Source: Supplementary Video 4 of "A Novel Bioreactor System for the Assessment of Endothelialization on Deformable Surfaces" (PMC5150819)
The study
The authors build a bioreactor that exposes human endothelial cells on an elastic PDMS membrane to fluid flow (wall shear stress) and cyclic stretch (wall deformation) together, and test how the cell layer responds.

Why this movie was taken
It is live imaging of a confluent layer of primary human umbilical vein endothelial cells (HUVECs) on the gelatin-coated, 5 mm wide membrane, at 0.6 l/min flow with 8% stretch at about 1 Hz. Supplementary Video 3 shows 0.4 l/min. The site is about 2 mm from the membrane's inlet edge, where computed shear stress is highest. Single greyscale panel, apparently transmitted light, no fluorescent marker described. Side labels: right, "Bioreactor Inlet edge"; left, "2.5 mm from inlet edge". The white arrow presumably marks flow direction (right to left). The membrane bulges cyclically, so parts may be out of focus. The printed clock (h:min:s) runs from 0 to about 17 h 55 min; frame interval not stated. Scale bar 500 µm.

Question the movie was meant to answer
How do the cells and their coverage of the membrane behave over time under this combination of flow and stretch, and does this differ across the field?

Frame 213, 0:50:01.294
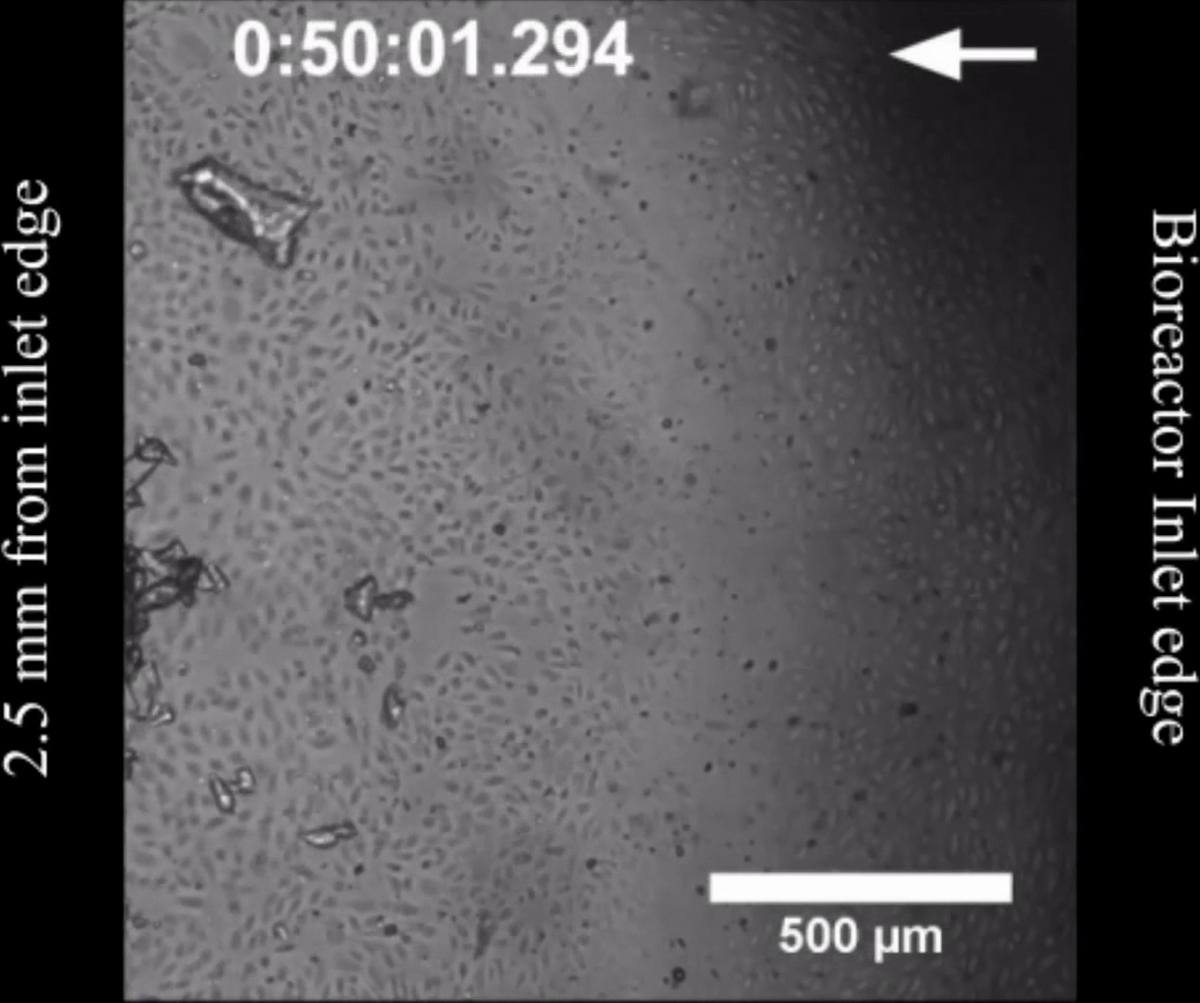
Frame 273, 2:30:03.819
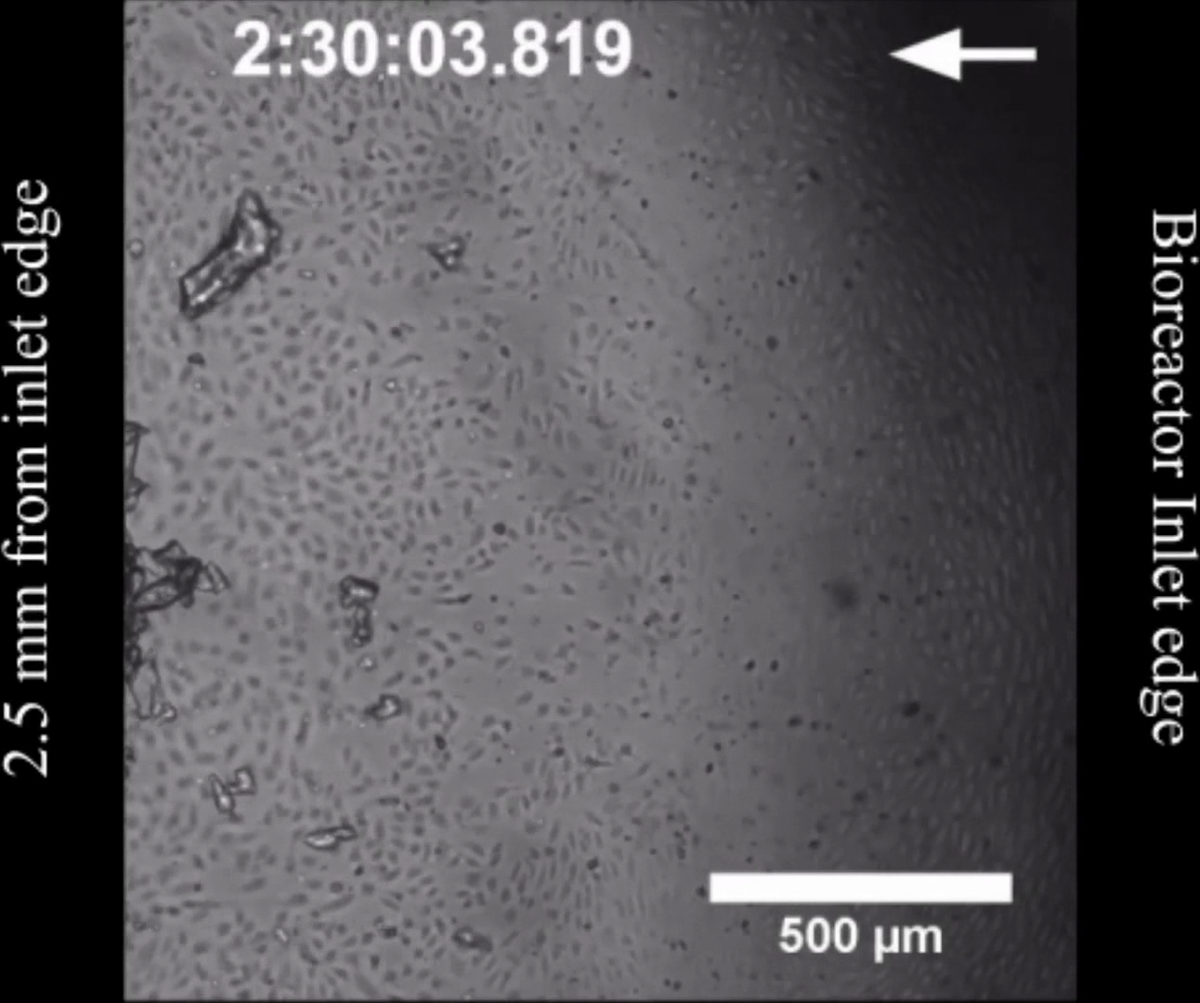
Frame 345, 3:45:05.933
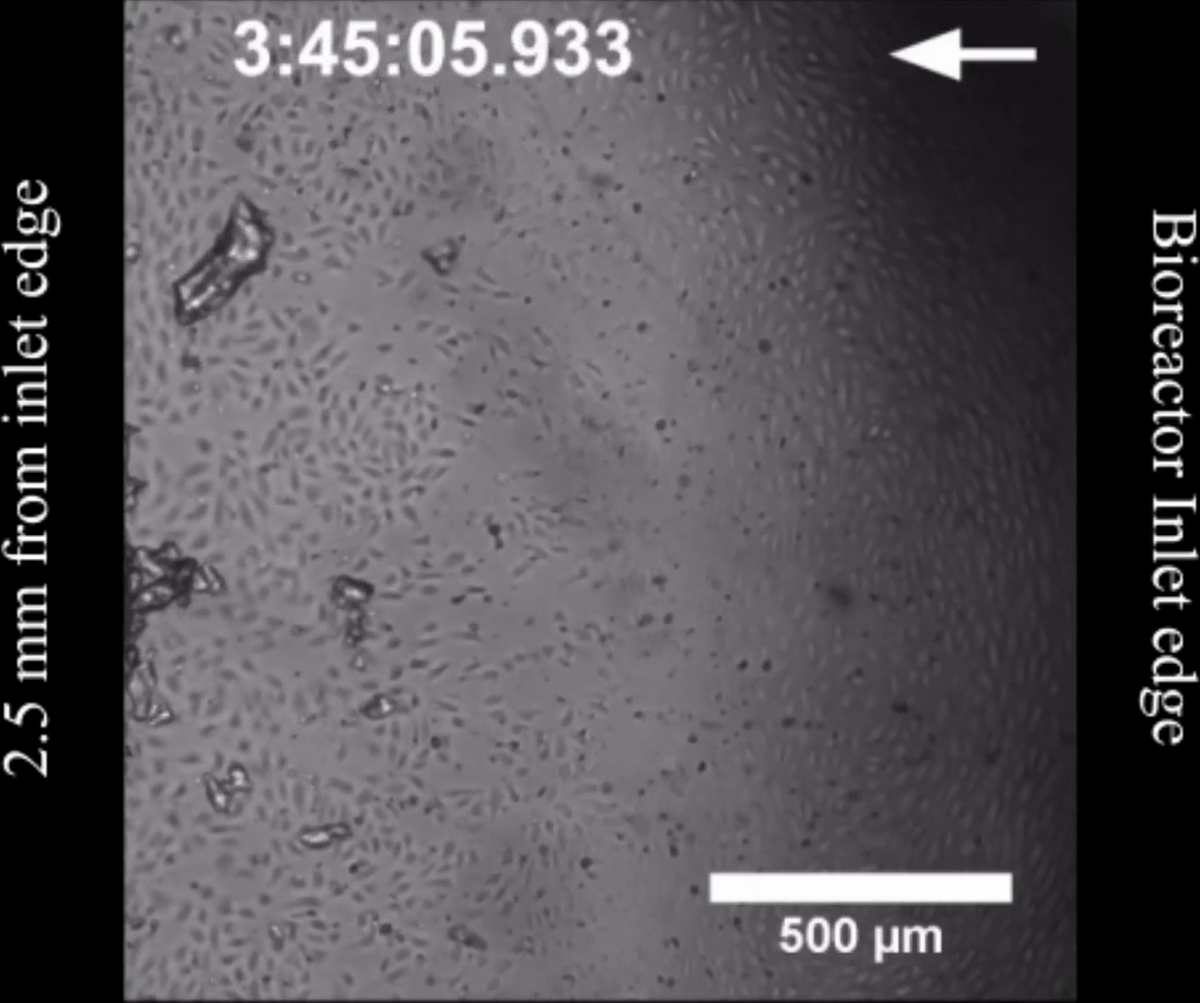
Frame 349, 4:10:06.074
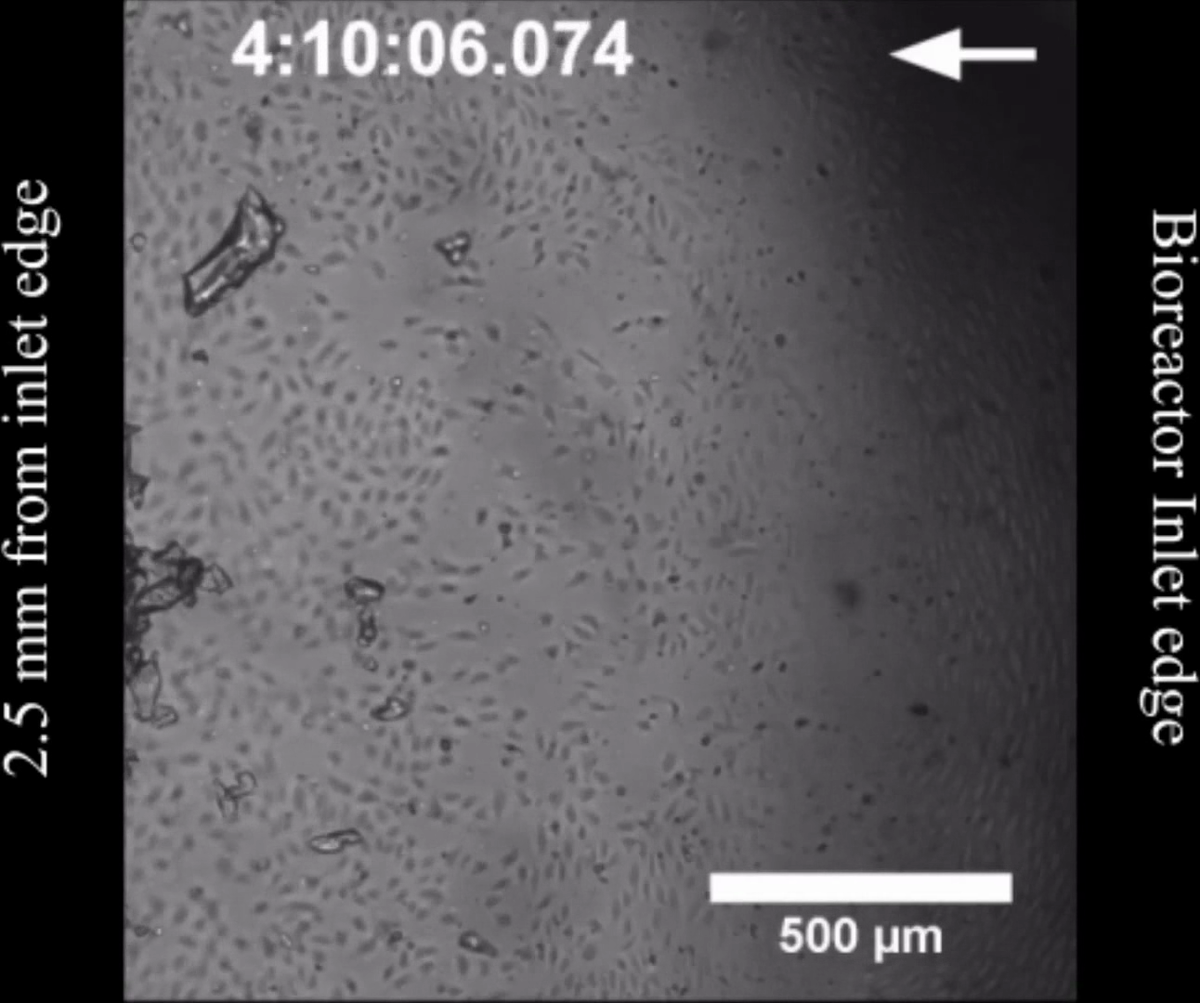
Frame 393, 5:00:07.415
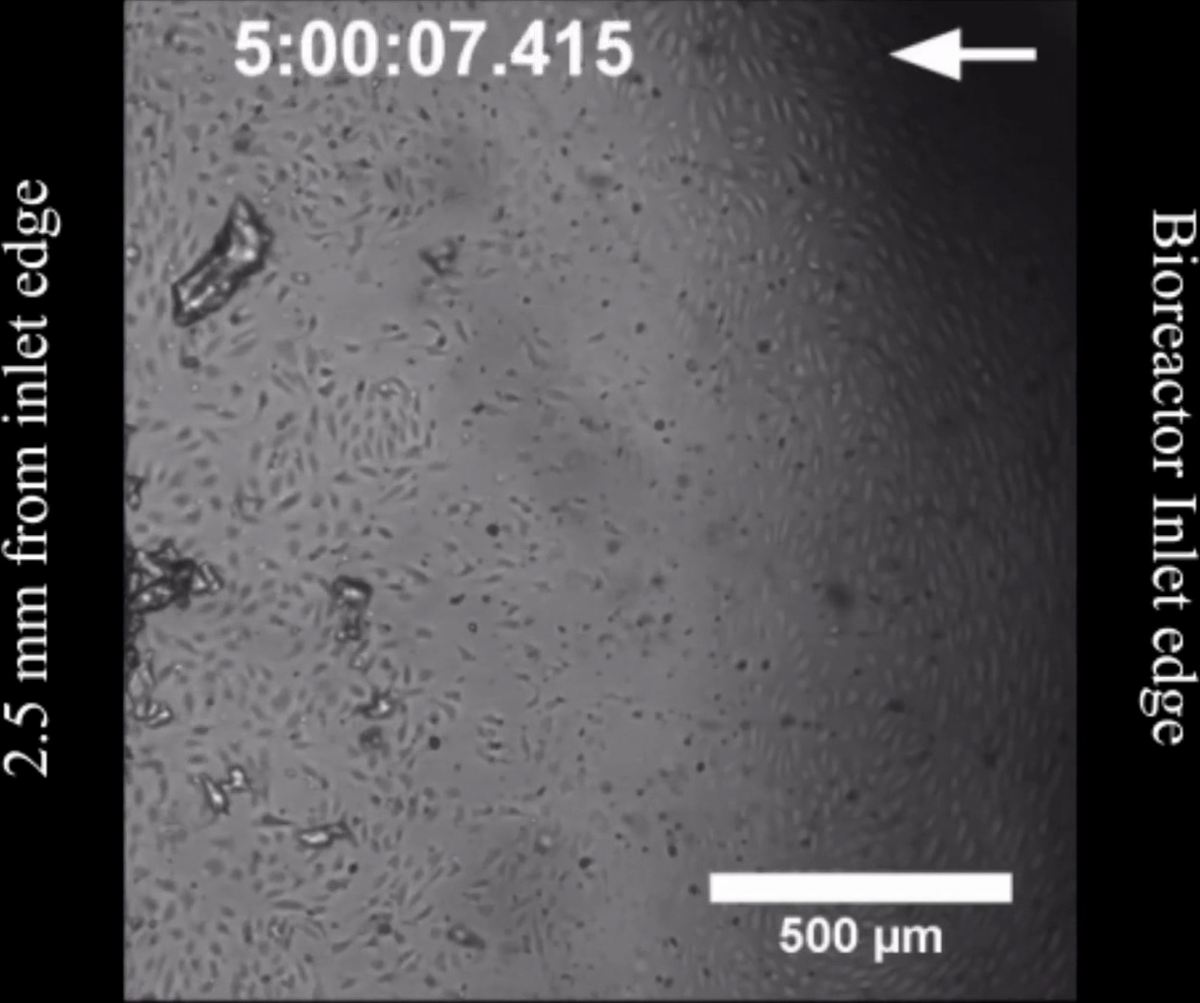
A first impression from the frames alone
Alignment and failure run in parallel: the inlet-side sheet turns across the flow within 1-2.5 h and survives, while the mid-field opens before a shared axis forms. The notes read a common axis about 10° off perpendicular to the flow by 1 h 15 min, strong by 2 h 30 min. In the same period mid-field cells keep mixed directions and open gaps. Strain avoidance and perpendicular alignment under high shear are both known. This sheet, however, lies where modelled shear is lower, which weakens a pure high-shear explanation and favours stretch or edge mechanics. I infer that early ordering may protect junctions, so survival could depend on whether a patch aligns before it tears. Low shear could equally cause the survival without any role for order.

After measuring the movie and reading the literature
Inlet cells form an arc as centre empties
In one film of human vein cells stretched under fast flow, cells near the inlet lined up in an arc within about two hours and mostly stayed while the middle emptied without lining up, but the film cannot tell whether lining up protected them or they simply felt less force.

What cannot be decided comes first. There is one movie of failure, and no flow-only, stretch-only or pre-aligned control, so whether order protects cells is untested.

Endothelial cells on this membrane meet fast flow, which peaks upstream of the dome's apex, and cyclic stretch, which is equal in all directions only near the apex. The first reader saw the inlet-side sheet align and survive while the mid-field tore.

The observation is largely right. Images come in bursts every 25 min. Cross-flow order rises within 2.5 h from 0.21 to 0.57 (x 860-960) and from 0.54 to 0.73 (x 960-1060); a texture measure agrees. The outer strip was already ordered in the first frame. The mid-field began along the flow (S -0.36), lost that by 50 min, and thinned from 148 detected cells to 83 at 2.5 h without a cross-flow axis.

The sheet's axis turns from about 118° at the top to 64-76° at the bottom, in 8 of 9 strip-by-time tests, around a centre near the membrane's own. Strain anisotropy could set this. So could near-wall flow, which fans sideways close to this strip in the authors' 0.4 l/min simulation. On the central band 3 of 3 strips lie across the main flow at 2.1-2.9 h, which modestly favours strain. Perpendicular order without visible failure also appears at 0.4 l/min (1 of 1 movie).

On survival the evidence is mixed. Against protection: far-left cells kept 70-90 of 110 at 3.8-9.2 h although their order fell to about zero by 5 h, and the ordered sheet's edge receded to x about 880 after 11 h, although counts there swing 37-99 with focus. For protection: columns with more early order kept more cells, and in 48 patches early order correlates with cells kept at 4.2-5.8 h (adjusted rho 0.34, p 0.02), but not at 7.5-10 h (0.11, p 0.44). Shear varies with the same position. Loss does match the computed shear peak and the published hole, so I favour shear at 65%.

The paper reports detachment at high shear and perpendicular alignment at 0.4 l/min, not this timing or arc; its 'perpendicular, then detach' is not what the cleared centre shows. Disorder preceding junction loss (PMC9165505) and alignment by strain anisotropy (PMC4941569) are published. What remains new is a description from one movie.

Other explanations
A. Cells follow local near-wall flow (30%). For: at 0.4 l/min the paper's CFD has a stagnation line about 1 mm from the inlet edge with near-wall flow fanning sideways, about where the movie's right edge lies; a fan also gives an arc; 0.55 Pa shear overrode strain in PMC4941569. Against: on the central band, where simulated flow downstream of that line is axial, cells are perpendicular. Untested at 0.6 l/min.
B. Perpendicular response to high shear (20%). For: the paper and PMC9165505; Video 3's ordered area lies in its higher-shear field. Against: the best-ordered strip here is in the low-shear margin, and the arc tilts the wrong way for perpendicular-to-fan (inference).
C. Early order protects (20% as a material cause). For: column-level trend and the 4.2-5.8 h patch correlation; PMC9165505 links disorder to junction loss. Against: no adjusted correlation at 7.5-10 h; far-left persistence without order; edge recession into ordered sheet.
D. Focus/contrast. Explains much of the swing at x 620-860; does not readily explain rising order in the sharper strip x 860-1060, where burst phases agree within about 0.1.
E. Debris starts gaps: some early gaps lie near debris; not tested.

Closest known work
Nearest, opened in passages: PMC9165505 - endothelial monolayers align along flow at 1.4 Pa and across it at 8 Pa; a shear switch causes a disordered state, then junction loss and gaps. Same: perpendicular order at high shear; disorder precedes failure. Differs: no stretch, failure triggered by a switch.
PMC4941569 (passages opened): HUVECs align perpendicular to maximum principal strain, more strongly with anisotropy; 0.55 Pa shear dominates. Same: strain anisotropy as cue. Differs: flow won there.
PMC7005002 and PMC13015479: seen as abstracts only (perpendicular lymphatic cells at maximum shear; trenches that lower shear keep endothelium).
PMC5150819: source, opened.
Left as new: the timing and arc of order in the inlet strip at 0.6 l/min, beside a centre that empties without it - one movie, descriptive.

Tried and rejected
Counting in the contrast-null band (x 620-760). Uniform 10° tilt, replaced by an arc. Counts at x 760-860 as proof of loss: withdrawn, they swing with focus. 'Order plays no part': withdrawn, since column and early patch trends run the other way. Video 3 right-edge column (x 690-840, S -0.2 to -0.56): set aside as a likely dark-area compression or scale-bar artefact, not proven. First segmentation gave no output, replaced by a check. Supp. Fig. 8 (0.2 l/min): inlet arc could not be judged by eye.

